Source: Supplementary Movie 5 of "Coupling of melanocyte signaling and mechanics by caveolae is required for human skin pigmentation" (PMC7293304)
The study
The authors study caveolae, small cup-shaped invaginations of the plasma membrane, in normal human epidermal melanocytes and keratinocytes. They use siRNA against caveolin-1 (Cav1), a main constituent of caveolae, and examine signalling, cell shape, cell-cell contacts and pigmentation.

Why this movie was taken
It is the Cav1-siRNA condition of a live-imaging comparison with control-siRNA melanocytes (Supplementary Movie 4). Melanocytes were transfected with siRNA on days 1 and 3 (3 days in total), then co-cultured with untreated keratinocytes for 14 h before imaging. Imaging is by transmitted light with a 40x dry objective, with no fluorescent marker. Both panels show the same field: on the left the melanocyte is outlined in yellow and the keratinocyte in green; on the right there are no outlines. The outlines are drawn annotations. One image every 5 min for 240 min; the printed clock runs from 00:00 to 04:00 (h:min). Playback 7 frames/s. Scale bar 25 µm.

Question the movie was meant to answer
How do the shape of a Cav1-siRNA melanocyte and its contact with a neighbouring keratinocyte behave over 4 h?

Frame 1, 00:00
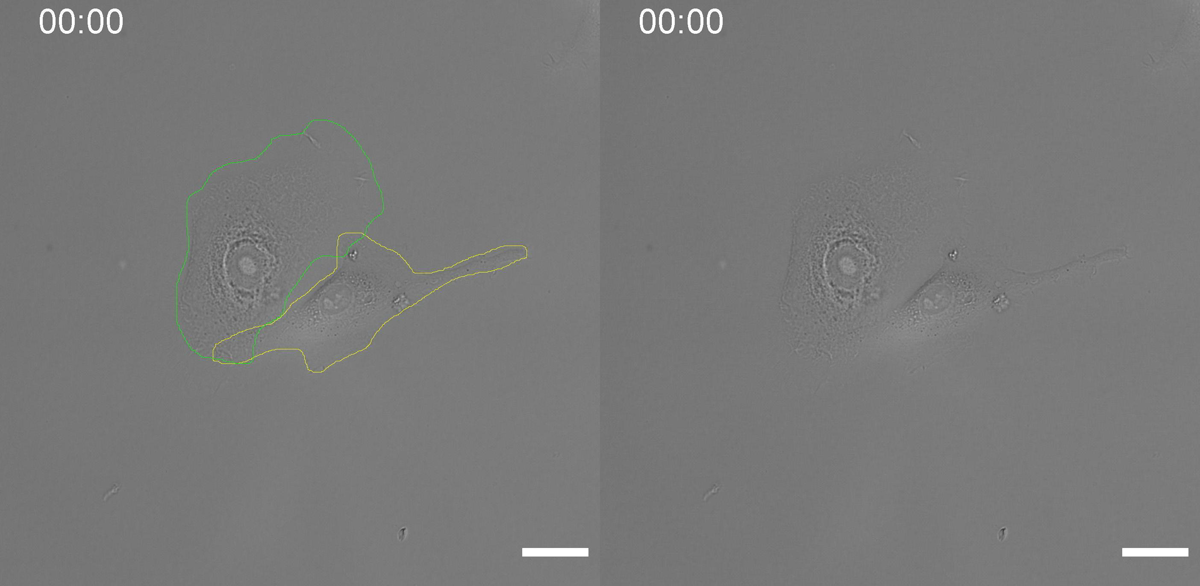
The system is a minimal epidermal pigment unit: one melanocyte touching one keratinocyte. In skin, melanocytes make melanin in melanosomes, extend actin- and microtubule-based dendrites between keratinocytes, and pass pigment across these contacts, while keratinocytes send back secreted factors that promote dendrite growth and pigmentation. Caveolae, built from Cav1 with cavins, can buffer membrane tension and organise signalling, so losing Cav1 could alter how the melanocyte shapes itself and holds its neighbour. Only the melanocyte received Cav1 siRNA; the keratinocyte was untreated, although knockdown itself cannot be seen in transmitted light.

After 14 h of co-culture, the two cells are already in contact. The keratinocyte is well spread, with a broad thin lamella and granular organelles packed around a nucleus with a prominent nucleolus. The melanocyte is smaller and polarised: one slender process, roughly 40 µm long, points away from the keratinocyte, while a blunter extension at the opposite pole overlaps the keratinocyte's margin. A second overlap lies near the melanocyte's upper corner, with a narrow gap between the two sites. Contact is therefore local rather than along the whole border. Whether overlap means adhesion, and whether these protrusions are stable or dynamic, a single frame cannot tell.

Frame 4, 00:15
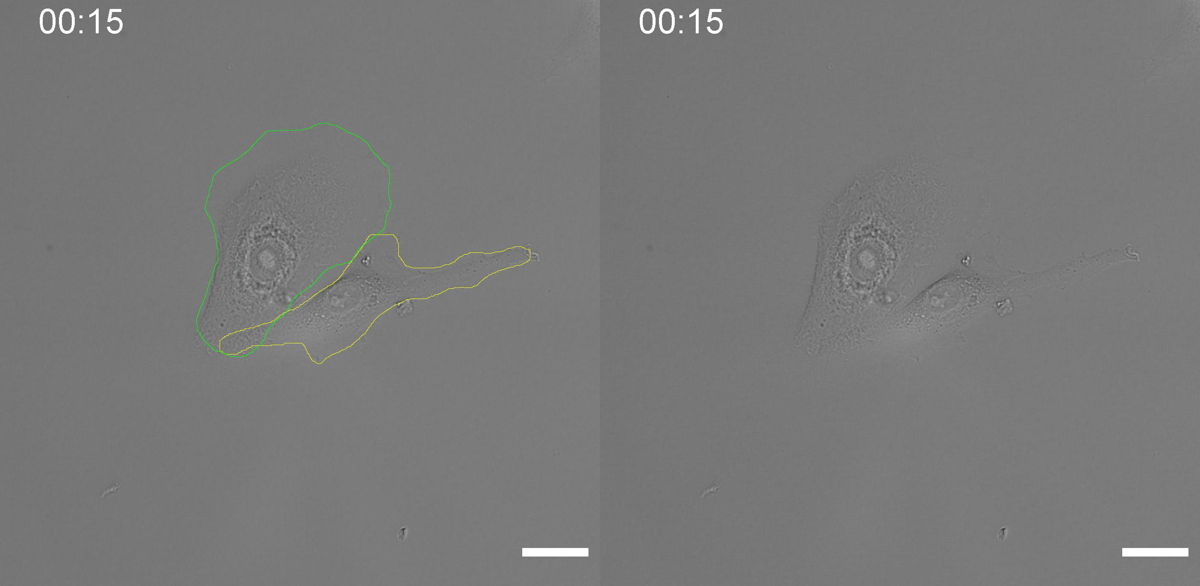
The keratinocyte is the more motile partner. It is shifting toward the melanocyte's side by drawing in its rear: its nucleus moves about 8 µm in 15 min, with the largest step in the first 5 min, while stationary debris rules out stage drift. The margin facing away from the melanocyte withdraws and becomes concave, but the broad opposite lamella advances only slightly. That asymmetry suggests actomyosin contraction at the rear with adhesions holding at the corners, as in other crawling keratinocytes; neither is visible directly.

The Cav1-siRNA melanocyte keeps its bipolar form. Its body shifts a few micrometres the same way, its long process broadens near the base without clearly lengthening, and its blunt pole stays overlapped with the keratinocyte's margin. Contact therefore survives this movement, while the gap between the two contact sites narrows but remains. The shared displacement could mean mechanical coupling, but independent migration would look alike over so short a time.

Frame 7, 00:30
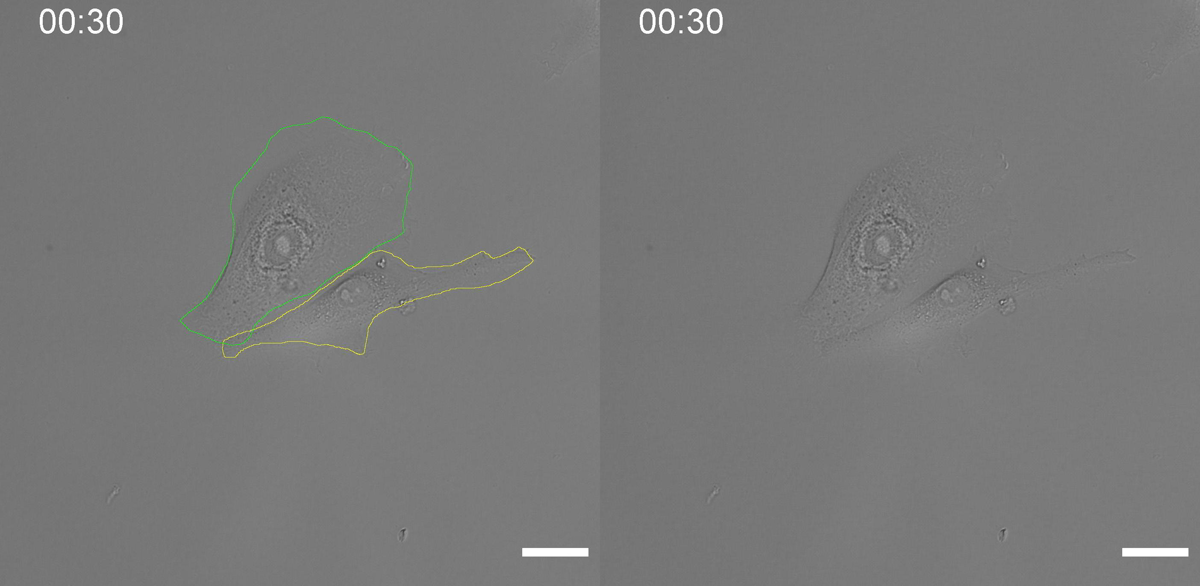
The keratinocyte has become a polarised crawler, advancing at the front as well as pulling in its rear flank. Its nucleus moves another 7–8 µm in steady steps, the lamella margin nearest the melanocyte's long process advances by a similar distance, and small folds at that margin are probably membrane ruffles. The trailing corner does not simply lag behind: after 00:20 it tapers to a point and reaches roughly 6–9 µm outward, away from the front, while the flank beside it draws in. Protrusion may therefore be starting at this end too.

This movement changes the contact without breaking it. The keratinocyte pulls back from the melanocyte's blunt pole, so their overlap shrinks from roughly 30 to 10 µm, yet along the melanocyte's flank the outlined borders now nearly coincide, closing most of the earlier gap.

The Cav1-siRNA melanocyte remodels locally. Its corner beside the keratinocyte flattens, while its free flank broadens toward the base of the long process, mainly after 00:20. Both poles barely move although its nucleus shifts about 4 µm, so they are probably anchored. The unequal displacements argue against rigid coupling of the two cells.

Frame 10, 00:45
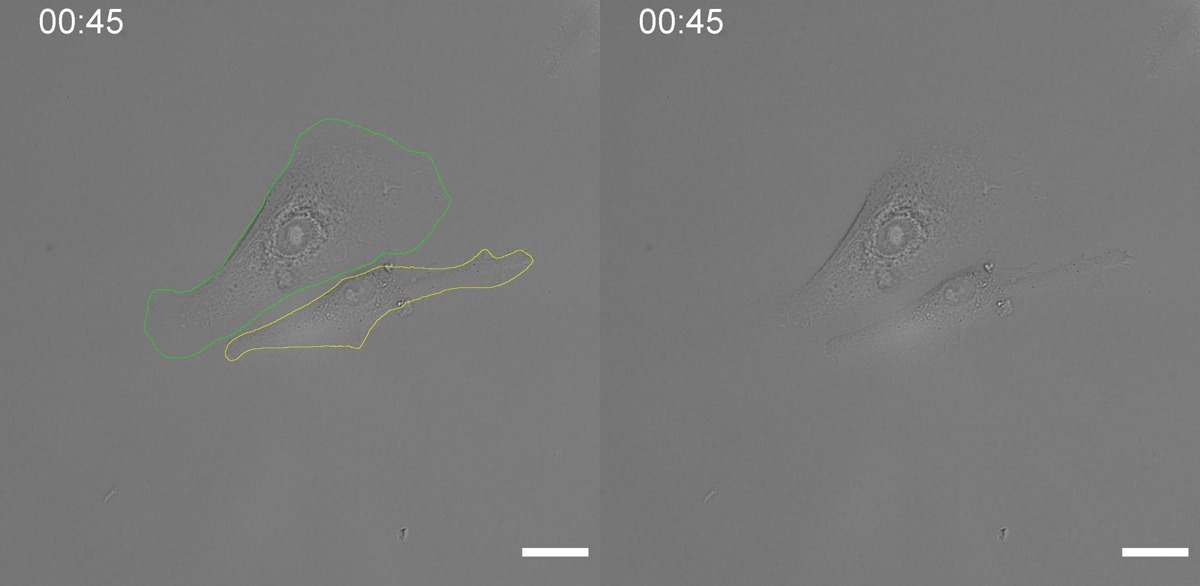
The keratinocyte is parting from the melanocyte while stretching into an elongated cell that protrudes at both ends. Its leading lamella advances about 14 µm, fastest after 00:40, with folds near the front that are probably actin-driven ruffles, and its nucleus follows by only 6–7 µm. The opposite end also spreads, extending about 13 µm by 00:40 and becoming a broad lobe.

As the keratinocyte's facing edge pulls straight, probably under actomyosin tension, contact is lost in sequence: the overlap at the melanocyte's blunt pole disappears between 00:35 and 00:40, then the flank separates by 00:45. The outlined gap is 1–2 µm at its narrowest, beside the melanocyte nucleus, and up to 5–6 µm along the blunt-pole arm. Very thin attachments could escape transmitted light, so this is a marginal separation.

The Cav1-siRNA melanocyte keeps both poles in place, and its shoulder beside the keratinocyte draws back slightly. It neither follows its partner nor visibly sends a new process across the gap. Weak adhesion is one explanation, but keratinocyte motility alone could suffice.

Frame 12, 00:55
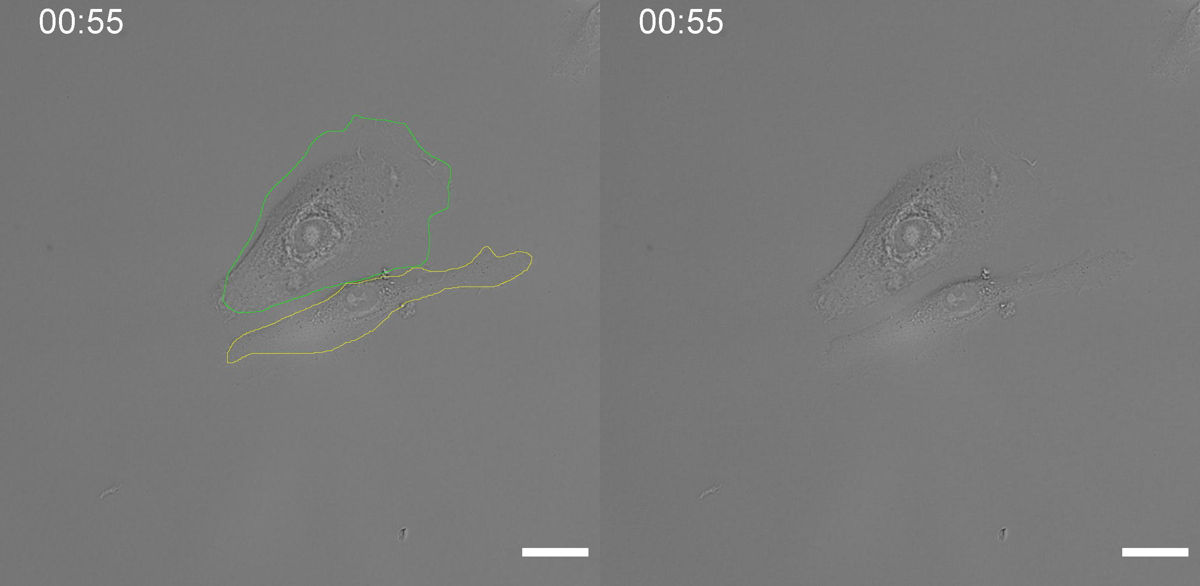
The keratinocyte is collapsing the end opposite its main lamella, ending its stretched, two-ended state. The broad lobe folds at 00:50, then its tip pulls in by about 30 µm in all, roughly 70% of it in the last 5 min. Such acceleration suggests that adhesions gave way under actomyosin tension. The nucleus moves only about 6 µm, and the main lamella gains little net ground: its margin becomes notched and ruffled, and the free flank bulges as the cell rounds up. The lobe was therefore a short-lived protrusion.

Contact returns, then shifts along the melanocyte. At 00:50 the outlined borders already touch beside the melanocyte nucleus and lie within 2–3 µm along much of the blunt-pole arm. By 00:55 the collapsing end opens a gap of roughly 10 µm at the blunt pole, while the borders meet from the melanocyte's shoulder toward the base of its long process, where the keratinocyte's lower front spreads. The separation lasted for only one image.

The Cav1-siRNA melanocyte holds both poles. Its outlined free-flank corner is drawn in to a smoother spindle, but fine spikes still reach beyond the outline there, so a thin sheet has probably survived. Touching outlines do not prove renewed adhesion.

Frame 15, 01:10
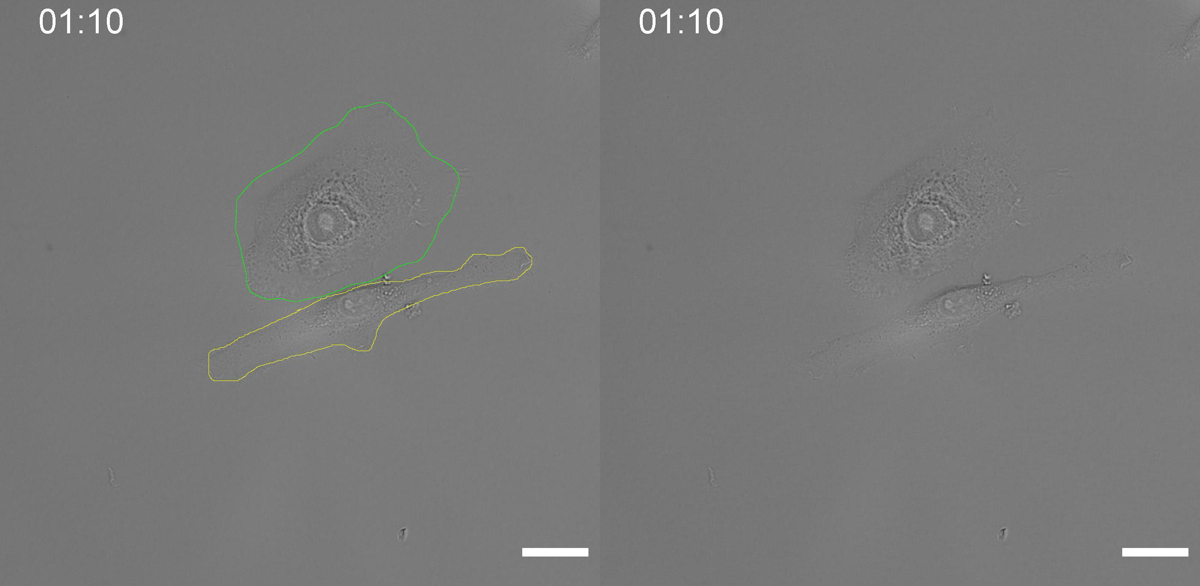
The Cav1-siRNA melanocyte now starts to reshape itself, stretching while its neighbour stays close. Its blunt pole extends about 9 µm away from the keratinocyte, roughly 3 µm per 5 min, and ends broad and flat with folds at the margin, which suggests lamellipodial actin growth. The long process keeps its tip in place while the nucleus moves only about 2 µm toward the advancing pole. Along the free flank beside the nucleus, fine spikes at 00:55 to 01:05 are followed by a short, folded, blunt sheet at 01:10, so this margin is probably ruffling rather than growing a dendrite. The blunt pole's earlier stillness was a pause, not lasting anchorage.

The keratinocyte loses its elongated shape and respreads as a broad polygon: its rear corner draws in another 9–10 µm, while the free flank spreads outward by a similar distance, mostly after 01:00, and the frontal notch fills. Its nucleus moves only about 6–7 µm.

Outlined contact persists beside the melanocyte nucleus but shortens at the base of the long process as the keratinocyte's lower front corner withdraws. Neither melanocyte protrusion points toward the keratinocyte.

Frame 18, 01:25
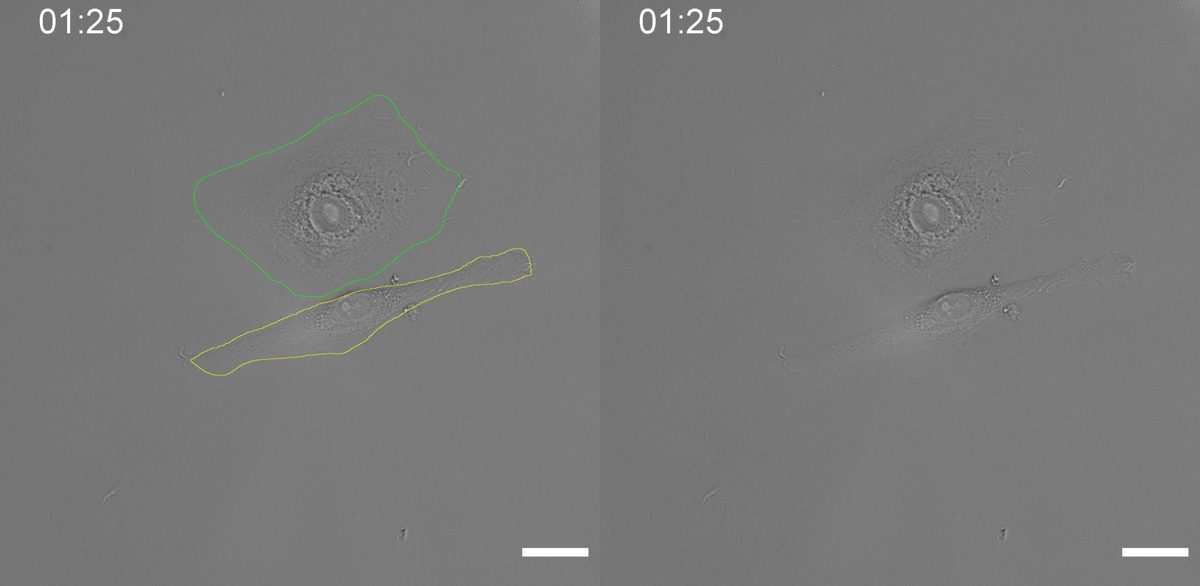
The keratinocyte is turning its protrusive effort away from the melanocyte, so contact shrinks mainly through its own retreat. Its free flank grows a corner about 16–17 µm outward, mostly before 01:20, while the neighbouring corner on the melanocyte's side withdraws by a similar distance and its nucleus moves about 4 µm away. Redirected actin growth with rear contraction would explain this. The outlined contact beside the melanocyte nucleus falls from about 25 µm to nothing, leaving a narrow gap of about 2 µm at closest.

The Cav1-siRNA melanocyte keeps elongating but does not follow. Its blunt pole gains about 7–8 µm and narrows to a tapered tip, while the nucleus and the tip of the long process stay put. The free-flank sheet folds at 01:15, then flattens into a smooth slope, so it was a transient ruffle rather than a new dendrite.

Bright curved strands appear at the keratinocyte's far margin and, at 01:20 and 01:25, at the melanocyte's advancing blunt pole. They change between images and lie along cell edges, which fits membrane ruffles at sites of active protrusion better than stray debris.

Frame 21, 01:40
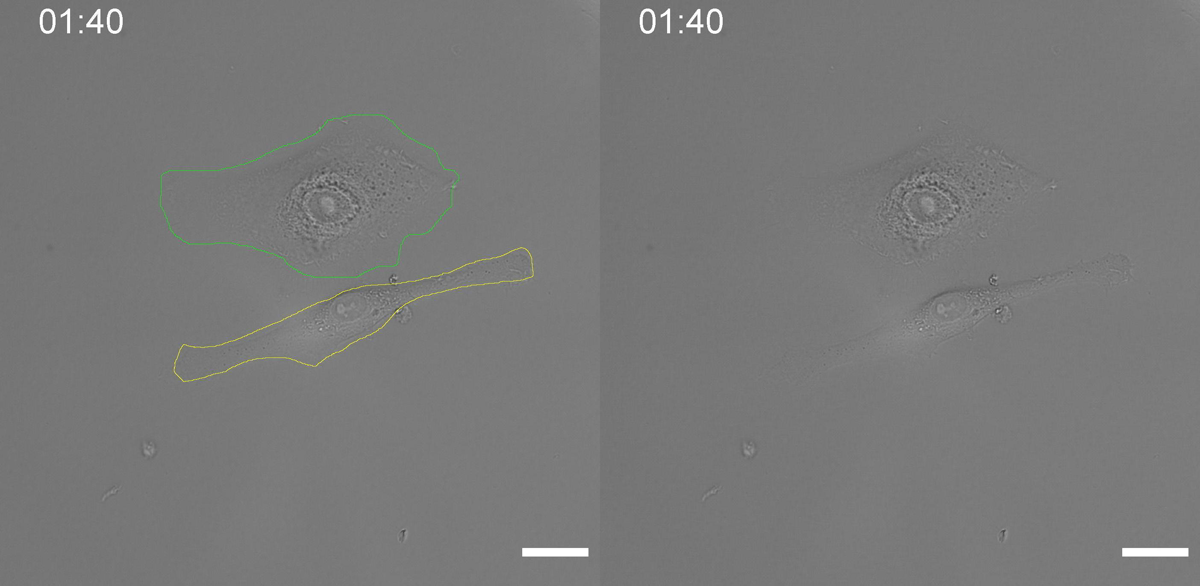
The keratinocyte has let go of the melanocyte's flank and is re-polarising parallel to it. The gap beside the melanocyte nucleus widens to about 4 µm by 01:30, then narrows slightly to about 3 µm as both edges change shape. The corner that the keratinocyte had grown on its free flank becomes a new lobe, advancing about 12–13 µm over the interval. Meanwhile its far free-side apex withdraws 7–8 µm, and the margin facing the melanocyte retreats by a similar amount, becoming notched by 01:35. One advancing lobe with narrowing flanks suggests that actin growth is concentrating at one end while actomyosin draws in the sides. The nucleus moves only about 3 µm. The thin lobe margin is known mainly from the drawn outline, which changes too evenly to time its advance within the interval.

The Cav1-siRNA melanocyte extends its blunt pole another 7–8 µm, roughly parallel to that lobe, and the end flares again. Its nucleus and long-process tip stay put, so it stretches rather than migrates. A low corner returns on its free flank, nearer the blunt pole, so that margin is still remodelling. Nothing visibly bridges the gap.

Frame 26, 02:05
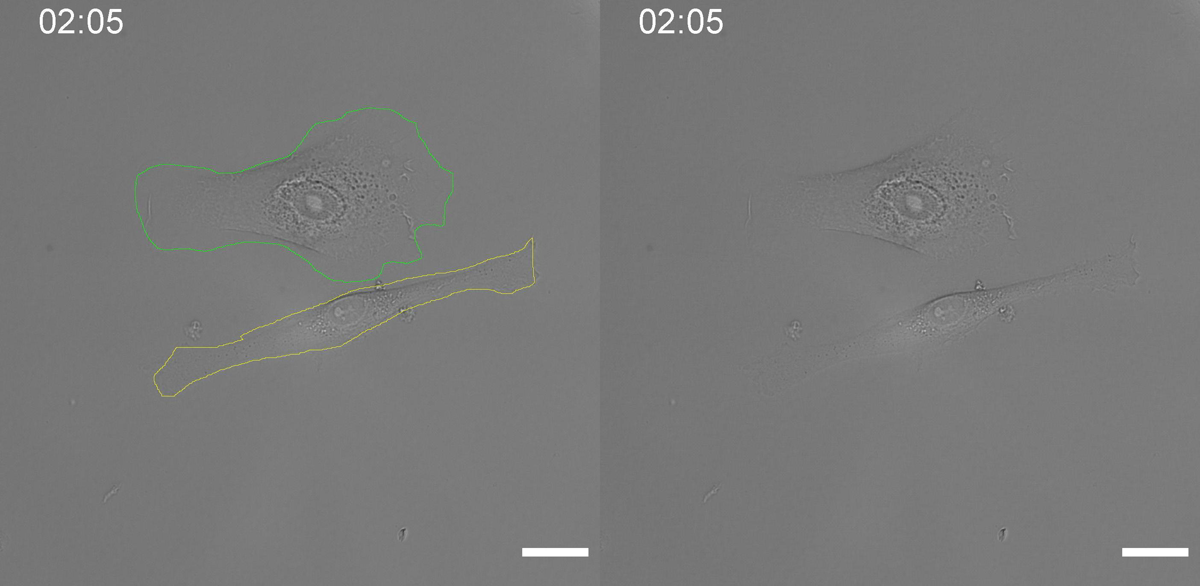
The keratinocyte has settled into a front-and-rear shape with a narrowing waist. Its new lobe keeps advancing, but at about 2 µm per 5 min, less than half its earlier rate, and the nucleus follows by only about 5 µm. Both flanks between lobe and nucleus draw inward, more on the melanocyte's side, and straight dark lines appear along them; these are probably taut edges or actomyosin bundles. The rear does not retract: it stays broad, and its margin facing the melanocyte reshapes irregularly, partly refilling the notch. This narrows the gap beside the melanocyte nucleus from about 3 to 2 µm without outlined contact.

The Cav1-siRNA melanocyte gains another 8–9 µm at its blunt pole, over a third of it in the first 5 min, while its nucleus stays put. The free-flank corner disappears by 02:00, so it too was transient. The long process thickens and its end fans out without lengthening, so both ends now look lamellipodial. Neither protrusion targets the keratinocyte, despite its proximity.

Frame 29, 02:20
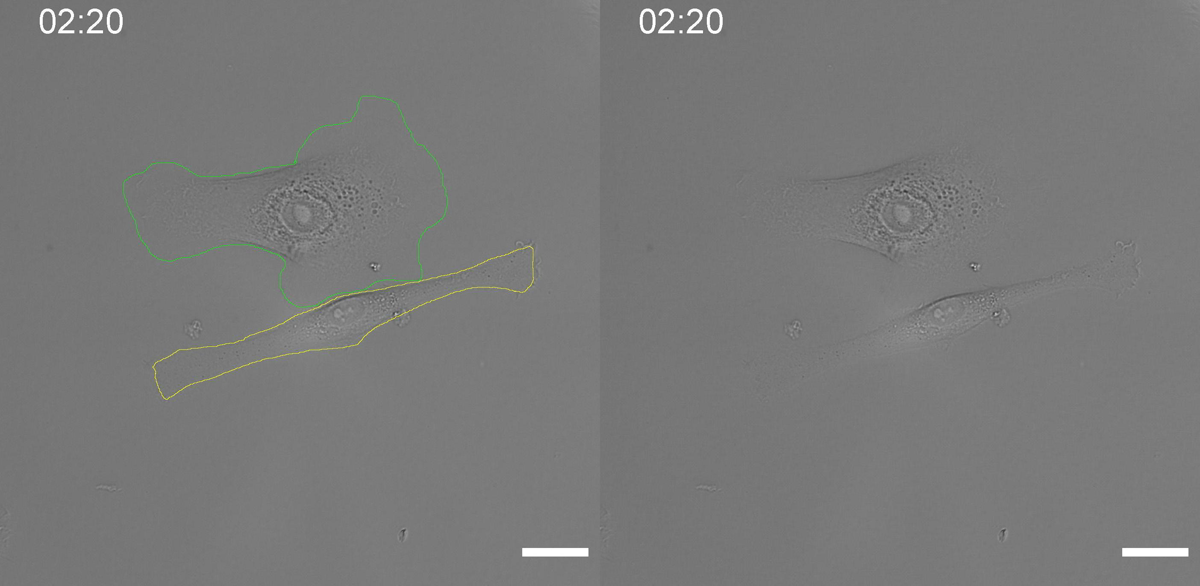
The keratinocyte re-establishes contact by spreading a lamella sideways onto the melanocyte, so my view that it had settled into a front-and-rear shape was premature. The margin beside its waist pushes out about 18 µm over the interval, while the opposite flank raises a smaller corner and the leading lobe gains only 4–5 µm. Its nucleus also shifts about 6 µm, partly toward the melanocyte. Actin growth is therefore probably spread over several sites again. The outlined borders come within about 1–2 µm by 02:15, and by 02:20 they run together for roughly 35–40 µm beside the melanocyte nucleus and the base of the long process.

A debris clump on the melanocyte's edge then moves about 8 µm onto the keratinocyte, at some 4 µm per 5 min after 02:10. Retrograde actin flow could carry it if the lamella has captured it, which would suggest real surface contact, though not adhesion between the cells.

The Cav1-siRNA melanocyte pauses in its elongation. Its nucleus and both ends stay nearly still, although the long-process end keeps ruffling, and it sends no protrusion toward its partner.

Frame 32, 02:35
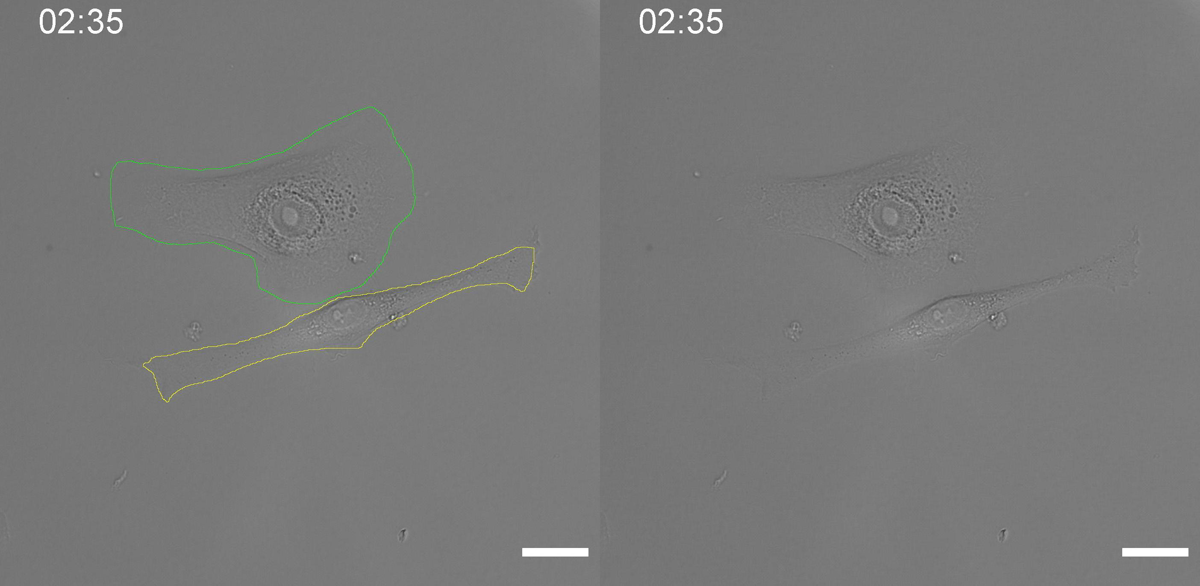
The keratinocyte is becoming polarised again, now truly crawling because its rear comes in as its lobe advances. The rear margin retracts by about 12 µm, while the leading lobe gains 4–5 µm and the nucleus follows by about 4 µm. The free flank loses its stepped corner and straightens, probably as actomyosin tension pulls it taut between adhesions.

The same retraction peels the keratinocyte off the base of the melanocyte's long process, starting by 02:25. Outlined contact falls from about 35–40 to 10 µm, persisting only beside the melanocyte nucleus, so the broad contact was brief. The debris clump moves another 8 µm, outpacing the keratinocyte nucleus and closing on it, which supports retrograde flow over the simple drag of a moving cell.

The Cav1-siRNA melanocyte resumes stretching, away from its partner. From 02:30 one corner of its blunt pole sends out a very thin sheet, which reaches about 13 µm beyond the earlier margin and well past the drawn outline; low contrast makes it easy to miss, and it is probably a lamellipodium. The fan at the other end also creeps out a few micrometres. Nucleus and flank stay put as contact peels away, with no visible deformation, which suggests weak coupling there.

